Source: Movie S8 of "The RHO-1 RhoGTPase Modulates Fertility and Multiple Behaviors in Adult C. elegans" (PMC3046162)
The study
RHO-1 is the worm's only RhoA orthologue and is essential in development. To study it in adults, the authors use heat-shock-inducible transgenes expressing either always-active RHO-1 or C3 transferase, a bacterial inhibitor of endogenous Rho, and examine behaviour and reproduction.

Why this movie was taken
It is one of a set recording ovulation in living adult hermaphrodites. This animal carries hsC3 transferase (nzEx4) and was heat shocked at 33°C. Worms were paralysed in Tricane and Tetramisole for 30 min and mounted on agarose pads. Single greyscale view, 40x objective; no fluorescent reporter is described for this assay. Methods give one image every 3 s for 45 min, but the file has only about 494 distinct frames, so its exact interval or span is uncertain. No clock or scale bar is visible in the two frames supplied, and no structures are labelled in them.

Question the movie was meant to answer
When endogenous Rho is inhibited in an adult, how do the oocytes, gonadal sheath and spermatheca behave over the recording?

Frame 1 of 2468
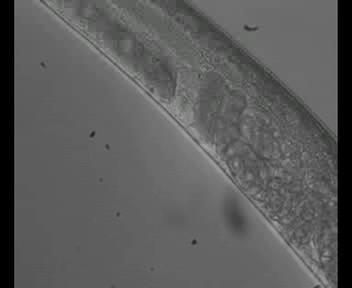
The proximal gonad of a hermaphrodite is a production line. Oocytes queue in single file inside a tube of contractile myoepithelial sheath cells, next to the spermatheca, a folding sac that stores sperm and opens into the uterus. In wild-type worms, sperm-derived major sperm protein triggers maturation of the oldest oocyte. The sheath then contracts harder and faster, the distal spermatheca dilates, and the oocyte is pulled in, fertilised and passed to the uterus. Rho, through Rho kinase and formins, promotes actomyosin contraction; in other work, the spermatheca needs it to expel the egg. C3 transferase inactivates endogenous RHO-1, so this movie tests whether that contractile cycle still runs.

In this still, the animal's midbody holds a dense, elongated mass that ends abruptly at a clearer zone, probably the proximal gonad or gut beside somatic reproductive tissue. Beyond the clear zone lie smooth, rounded profiles, possibly oocytes or an egg near the spermatheca, and then a crowded granular region with many small rounded outlines, perhaps embryos in the uterus. Without labels, I can't fix the spermatheca's position or tell whether the crowding is abnormal. No oocyte is clearly caught crossing a constriction, and contraction can only be judged from later frames.

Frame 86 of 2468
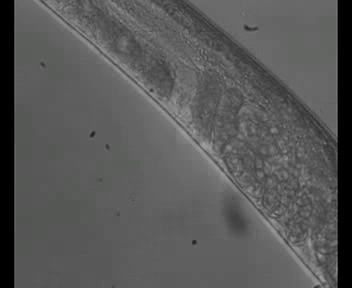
The oocyte queue isn't advancing; it slides slightly the other way, together with everything around it. The elongated mass contains a pale, round, nucleus-like spot, which favours proximal oocytes over gut, although intestinal nuclei can look similar. This mass, the clear zone beyond it (probably the spermatheca), the intestine alongside and the crowded region all retreat from the uterine side by a quarter to a third of that nucleus's width. Because the gut moves as far as the gonad, the animal is probably shifting or shortening lengthwise, not pulling on its oocytes. No oocyte enters the clear zone, and nothing suggests a strong sheath contraction. That fits weakened actomyosin contraction after Rho inhibition, but also the ordinary pause between ovulations.

Beyond the clear zone, the two smooth profiles keep their order and the border between them becomes easier to see, perhaps two eggs or oocytes pressed together. In the crowded region, small cell-like outlines become clearer as they ride along with the shared shift. They are probably embryonic cells, possibly in embryos retained in the uterus. A sharpening picture also brings new outlines into view, so I wouldn't call it division or uterine contraction.

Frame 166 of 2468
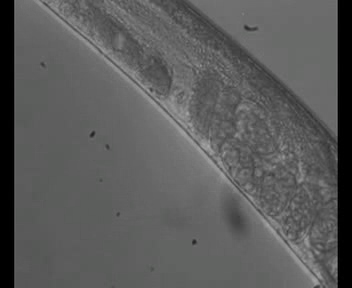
The queue still hasn't advanced, but its oldest member is now easier to recognise. The end of the dark mass resolves into a separate, rounded cell, probably the -1 oocyte. The pale nucleus noted earlier seems to belong to the cell behind it, which strengthens the case for oocytes over gut. No nucleus is clear in the end cell. Maturing oocytes round up and lose their nuclear envelope before ovulation, so it could be maturing, but a nucleus outside the focal plane and a sharper outline would look the same.

The oocyte's leading edge stays outside the clear zone, which neither dilates nor engulfs it. Small granular spots there could be spermathecal cells or sperm. The sheath makes no obvious squeeze, although brief basal contractions could fall between the sampled frames.

Beyond it, the two smooth profiles keep their order, and the embryo-like clusters become better outlined without being carried along. The small shared shifts look more like body or focus drift than transport.

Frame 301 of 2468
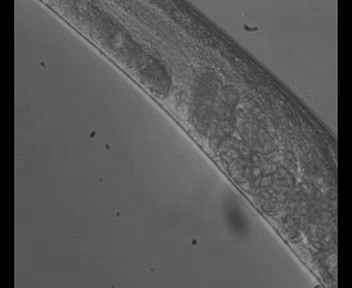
The ovulation cycle still isn't moving oocytes forward. The probable -1 oocyte holds its leading edge against the clear zone, and the cell behind it keeps its visible nucleus, so neither has been pushed along or pulled in. The indentation between them deepens slightly at times, but without the sustained squeeze or spermathecal dilation that would mark ovulation. Rho inhibition could be leaving the sheath and spermatheca too weak, but an immature oocyte or the anaesthetic could also keep the system quiet.

Beyond the clear zone, the smaller smooth profile first rounds into a knob, then its lower border with the larger one fades, leaving a notched outline. I earlier suggested two eggs or oocytes, but they could instead be lobes or cells of one early embryo. A focus change could produce part of this, so I wouldn't call it division or fusion. The probable embryos shift their internal cell outlines while staying in place, suggesting local cell rearrangement rather than uterine transport.

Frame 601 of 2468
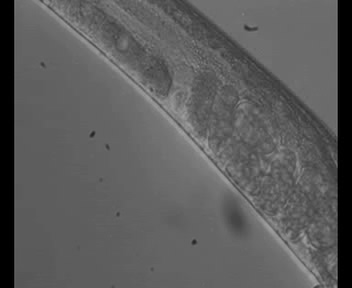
The ovulation cycle remains stalled at the spermatheca's entrance, although the oocytes are not entirely still. The nucleus of the second cell shifts slightly toward the probable -1 oocyte, early in the interval, and then holds, while the leading edge barely advances. By the end that edge is blunter and more angular, and the notch between the two cells is shallower. Weak sheath tension or crowding from behind could press the oocyte against a closed spermatheca, but a focus change could also contribute. The clear zone neither dilates nor engulfs it, so this isn't ovulation. Lost Rho-driven contractility fits, but so does anaesthesia or an oocyte not yet ready.

Beyond it, the smaller smooth profile is again rounded and bordered, so the fading I described earlier was probably focus rather than fusion. In the probable embryos, cell outlines become finer and pale gaps mark their edges. Continued cleavage or rearrangement may contribute, but no individual division is traceable, and the embryos stay in place.

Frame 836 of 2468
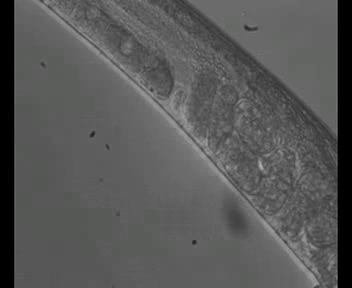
Ovulation still hasn't begun, although the oocytes behind the entrance move a little. The second oocyte's nucleus creeps toward the probable -1 oocyte, mostly late in the interval, while the leading edge barely advances and goes from angular to smoothly rounded. A second pale nucleus becomes clear farther back, strengthening the reading of a single-file oocyte queue. The sheath may be pressing weakly on the queue, or the cells may simply be settling; rounding could also mark maturation, but a focal shift could mimic it. The clear zone stays closed. Impaired Rho-driven contraction remains plausible, though anaesthesia or an immature oocyte would also fit.

In the uterus, the crowded cells resolve into several closely packed, oval embryos, with curved boundaries and a bright gap between neighbours. These outlines appear together around mid-interval and then hold, so focus probably revealed them. The embryos show no net transport toward the vulva, but this stretch alone can't show whether they are abnormally retained.

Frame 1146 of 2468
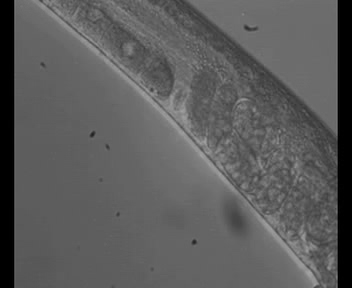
Ovulation remains stalled: the probable -1 oocyte keeps its rounded leading edge against the closed clear zone, and nothing enters it. The second oocyte's nucleus sits only slightly closer to the end cell, with its outline less crisp by the end. That fits slow settling or weak pressure from the sheath, without the strong squeeze that normally drives an oocyte forward. The continued quiet is consistent with lost Rho-driven contractility, but anaesthesia or absent maturation signals could still explain it.

In the uterus, the embryos stay in their places while the bright gap between neighbours shrinks gradually and a long, straight border sharpens beside it. The embryos may be settling more tightly against one another, their shells flattening where they touch, though a slow focal drift could also hide the gap. Their internal cell outlines keep changing, so development may be continuing, but I can't follow a single division. The embryos aren't moved toward the vulva, so uterine transport is also quiet.

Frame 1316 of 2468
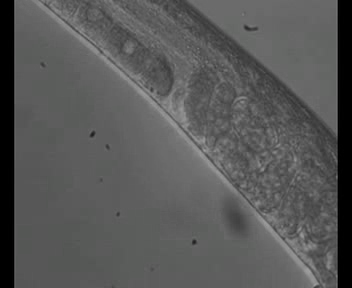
Ovulation stays stalled, and the main shift runs the wrong way for egg transport. The nucleus behind the probable -1 oocyte edges toward it, then falls back to where it began, and the oocyte's leading edge retreats a fraction. Beyond it, the clear zone, the larger smooth profile and the uterine embryos slide back by about a fifth of a nuclear width, and the intestine beside them slides equally far. The gap between oocyte and profile therefore narrows slightly because the oocyte's edge lags behind a movement of the whole midbody. Lengthwise shortening or slipping of the animal explains this better than embryos crowding a slack spermatheca. Weak Rho-driven contractility would fit the continued quiet, but the shift itself doesn't report it.

The small oval structure inside the clear zone becomes harder to see, probably through focus. The smaller profile gains a clearer, rounded outline, supporting a separate cell or egg. In the uterus, the long border between embryos fades to a short segment, so focus probably contributed to its earlier sharpening. Internal cell outlines keep changing, consistent with continued development, but no embryo moves toward the vulva.

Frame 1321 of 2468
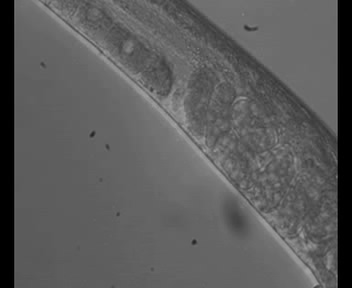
The system didn't visibly change: across what is probably a single image step of a few seconds, oocyte, spermatheca and embryos all keep their places. Fine detail sharpens everywhere at once, which a focus change explains better than any tissue acting. The probable -1 oocyte is more clearly set off from the cell behind it, but its leading edge hasn't advanced, and the second nucleus stays put. The sheath makes no visible squeeze, and the clear zone doesn't open.

The small oval structure inside that zone is easier to see again, so its earlier fading was probably focus. The larger smooth profile still sits close to it, without shifting further. In the uterus, the curved borders where embryos abut become crisper without moving, supporting tightly packed embryos in place. This step adds no evidence on Rho-driven contractility.

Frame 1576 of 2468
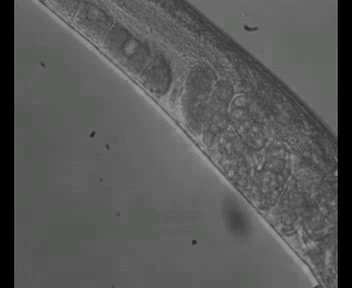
Ovulation remains stalled, while the midbody slides back past the oocyte queue. About two-thirds of the way through, the intestine, the spermatheca, the larger smooth profile, the uterine embryos and the leading edge of the probable -1 oocyte all step away from the vulva together, within about 50 frames, and then hold. The nucleus of the second oocyte doesn't follow; it even edges forward late in the interval, so the end oocyte looks shorter along the gonad. Because the gut takes the same step, the animal's body probably shortened or slipped, pressing the end oocyte from its spermathecal side. A sheath squeeze would have driven its leading edge the other way. Borders between successive oocytes become easier to see, strengthening the single-file reading, though focus probably helps. The clear zone now shows narrow, elongated internal outlines, consistent with the folded walls of an empty, closed spermatheca.

In the uterus, the embryo beside the smaller smooth profile gradually reveals several pale, round spots, probably nuclei, supporting a multicellular embryo. Development may be continuing, but a moving focal plane could expose these nuclei without division. The long border between neighbouring embryos returns early and persists, so its earlier fading was probably focus. No embryo moves toward the vulva.

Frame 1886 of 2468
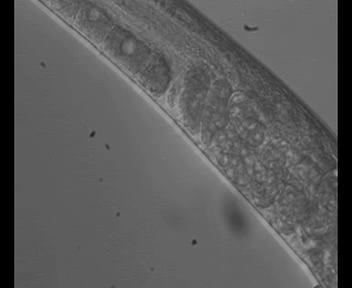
Ovulation remains stalled, and the oocytes behind the entrance rock forward and back without progress. The second oocyte's nucleus creeps toward the spermatheca for roughly the first third of the interval, then gradually retreats by about twice as much, while the nucleus farther back ends slightly ahead of where it began. The leading edge of the probable -1 oocyte retreats slowly, at the same pace as the closed spermatheca and the intestine beside it, so that part is the body moving. The nuclear rocking isn't shared by the gut and is probably settling or weak, reversible tension in the gonad. It is far too slow for individual sheath contractions, which take seconds. The large, round nuclei of this oocyte and the one behind become crisper, as expected for oocytes still in meiotic prophase. Low Rho-driven contractility fits, but so do anaesthesia and missing maturation signals.

Beyond the spermatheca, the border between the smaller and larger profiles can be followed from the rounded knob almost to the body wall. The knob is therefore probably one end of a long body lying flat against the larger one; two packed eggs or two cells of one embryo both remain possible. In the uterus, the bright gap and long embryo border fade as other planes appear, so focus limits any claim of cleavage. No embryo moves toward the vulva.

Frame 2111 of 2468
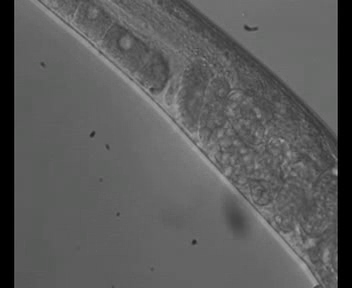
Ovulation remains stalled, and the whole midbody slides slightly back. The probable -1 oocyte, the spermatheca and the larger smooth profile beyond it shift together by about a fifth of a nuclear width, half of it in a quick step late in the interval, and the intestine beside them shifts just as far. The body wall's smooth outline couldn't show such lengthwise sliding. This shared movement points to the animal shortening or slipping, not to the sheath pulling on one oocyte. The second oocyte's nucleus retreats nearly twice as far, mostly before the step, so part of its earlier approach relaxes. The spermatheca keeps its narrow, folded outline and never opens. Weak Rho-driven contractility still fits, but so do anaesthesia and an unready oocyte, whose nucleus remains out of view.

The smaller profile now shows rounded, cell-like compartments at both ends, favouring a multicellular early embryo over an uncleaved egg or a single cell. In the uterus, a curved embryo border emerges around mid-interval, and a rounded cell cluster sharpens at the end of one embryo near the body wall. Cell rearrangement may contribute, but changing focus could reveal both. No embryo moves toward the vulva.

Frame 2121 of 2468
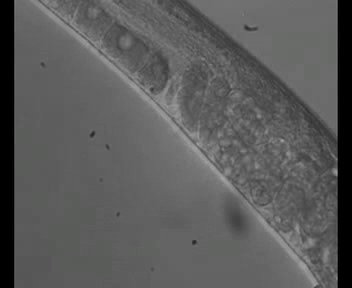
The system didn't visibly change over what is probably only a couple of image steps, a few seconds. The -1 oocyte, the nucleus behind it and the closed spermatheca keep their places, so the sheath makes no detectable squeeze and ovulation remains stalled. The membrane boundary between the last two oocytes becomes a distinct line running across the tube, confirming two separate cells in the queue. Because embryo borders in the uterus fade at the same moment, a focus shift explains this better than a deepening furrow.

The smaller profile keeps its rounded upper compartment, but the lower one becomes hard to see, so my multicellular-embryo reading is still only tentative. The rounded cell cluster near the body wall persists, while the curved border of a neighbouring embryo shrinks to a short segment, too fast and too widespread for cell rearrangement. No embryo moves, and this step adds no evidence on Rho-driven contractility.

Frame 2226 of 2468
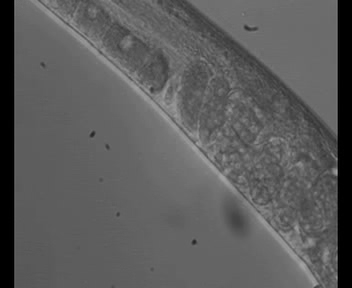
Ovulation remains stalled: the probable -1 oocyte keeps its leading edge outside the closed spermatheca, with no sustained sheath squeeze. Late in the interval the second oocyte's nucleus loses its crisp, round outline without moving forward. Nuclear envelope breakdown could look like this, but the -1 oocyte normally matures first, and the nucleus farther back changes appearance too, so a focal shift is likelier. Weak Rho-driven contractility still fits, as do anaesthesia and missing maturation signals.

Beyond the spermatheca, the smaller profile resolves into one long, smooth body with a small, round, nucleus-like spot near one end, separated from the larger profile by a continuous bright border. That favours two neighbouring eggs over lobes of one embryo, and weakens my reading of cell compartments at both its ends. In the uterus, the border between multicellular embryos appears, fades and returns in place, so it reflects focus rather than cleavage. The embryos stay packed, with no transport toward the vulva.

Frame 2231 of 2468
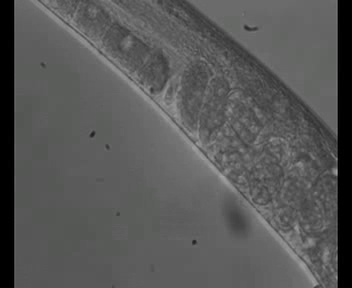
The system didn't visibly change over what is probably a single image step of a few seconds. The probable -1 oocyte stays outside the closed, folded spermatheca, the nuclei behind it hold their places, and the sheath makes no detectable squeeze. The second oocyte's nucleus keeps the same softened outline without dispersing further, which gives no new support for nuclear envelope breakdown.

In the uterus, the rounded cell cluster near the body wall stays at the end of its oval embryo, whose curved side is marginally clearer. Neither the cluster nor the neighbouring embryos move, so a slight focus or image-quality change explains this better than cell rearrangement. The two smooth profiles keep the border between them, still favouring neighbouring eggs. A pause this short is expected even between normal ovulations, so it adds nothing on Rho-driven contractility; only the long stall seen across earlier frames bears on that, with anaesthesia still a competing explanation.

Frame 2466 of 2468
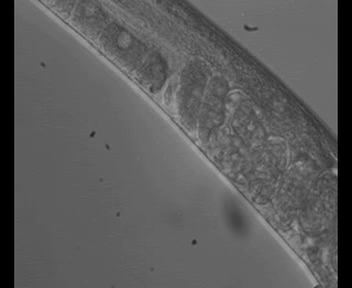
The recording ends with ovulation still stalled: no oocyte has entered the closed, folded spermatheca at any moment. The second oocyte's nucleus regains its large, round, crisp outline early in the interval and keeps it, so its earlier softening was focus, not nuclear envelope breakdown, and this oocyte is probably still in prophase. The nuclei of the second and third oocytes drift back from the spermatheca by about a quarter of a nuclear width, while the -1 oocyte's leading edge retreats only as much as the intestine beside it; the queue is relaxing, not being pushed. In the companion wild-type recording of 45 min, one oocyte was ovulated after visible sheath jerks, under the paralysis described for these recordings, so anaesthesia alone is a weak explanation. Weak Rho-driven contractility fits, but an uninduced transgenic companion also failed to ovulate in 45 min, so missing maturation signals or ordinary variation remain possible.

The smaller profile shows several pale spots, perhaps nuclei, which reopens the early-embryo reading. In the uterus, a curved double border sharpens late around one embryo, probably an eggshell edge brought into focus. The embryos stay packed, with no transport toward the vulva.

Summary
Sheath cells normally squeeze a mature oocyte into a dilating spermatheca, which passes it, fertilised, to the uterus; Rho-driven actomyosin supports that contractility. Here no ovulation is seen. Frame numbers give only relative time: the span is about 25 min if the roughly 494 images reported as distinct are 3 s apart, or nominally 45 min, and the file doesn't settle which. The probable -1 oocyte is recognisable from frame 166. Its leading edge stays outside the probable spermatheca, which never opens and shows folded outlines from frame 1576. Three slow movements run through the recording. Until about frame 300, gonad, gut and embryos all slide away from the vulva together. From 301 to 1146 the oocytes behind the entrance creep toward it, the second nucleus by about one nuclear width, while the leading edge and the gut barely move. From then on, gut, spermatheca and embryos slide back as a block, again by about one nuclear width, with quick steps near 1500 and 2070, and the second nucleus retreats after about 1690. Multicellular embryos stay packed in the uterus, with no transport toward the vulva. Cell outlines within them change, but focus prevents me from confirming divisions.

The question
The movie answers this partly. With Rho inhibited, oocytes queue without ovulating, the probable spermatheca stays closed and no strong sheath squeeze is evident; frames 601, 1321, 2111 and 2466 show this best. In the companion wild-type movie, proximal oocytes jerk repeatedly, by up to about a quarter of a nuclear width, and one enters the spermatheca roughly 15 min in and leaves it about 12 min later, taking its images as 3 s apart. In the heat-shocked, active-RHO-1 animal, rhythmic contractions are obvious. Here the second nucleus's quick movements stay within about an eighth of a nuclear width, though small twitches at the limit of detection, or between images, remain possible. Tricaine with levamisole, a closely related mixture, is also used to film ovulation (PMC5148669), so anaesthesia alone is a weak explanation. The stall is less telling than the quiet: an uninduced active-RHO-1 animal also failed to ovulate in 45 min. With no oocyte entering, the spermatheca's ability to dilate or expel goes untested. This one animal can't separate lost Rho-driven contractility from heat shock, missing maturation signals or ordinary variation.

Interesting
1. The -1 oocyte never shows a clear nucleus, while those behind it do (2111, 2466). It may have matured without being ovulated, or its nucleus lies out of focus. Confidence is low. Z-stacks with histone and nuclear-envelope reporters would decide, and could reveal endomitotic DNA replication.

2. The gap between the -1 oocyte and the larger profile narrows by about a fifth (301 to 2466), but the gut beside the profile slides back just as far. The animal probably shortens or slips lengthwise, so uterine crowding isn't needed. I'm fairly sure the movement is shared, unsure what drives it. Tracking a body-wall muscle or cuticle marker with a gonad membrane reporter, in heat-shocked, anaesthetised non-transgenic controls, would test it.

3. The -1 oocyte appears to shorten along the gonad by about a quarter between frames 301 and 1701, and stays short. Neighbours first creep in from behind; later its leading edge is carried back with the body. Endwise compression against a closed spermatheca would explain this, though changing focus could shift the visible border between cells. Confidence is moderate for the shortening, low for the mechanism. Tracking membrane and nuclear markers in three dimensions would distinguish them.

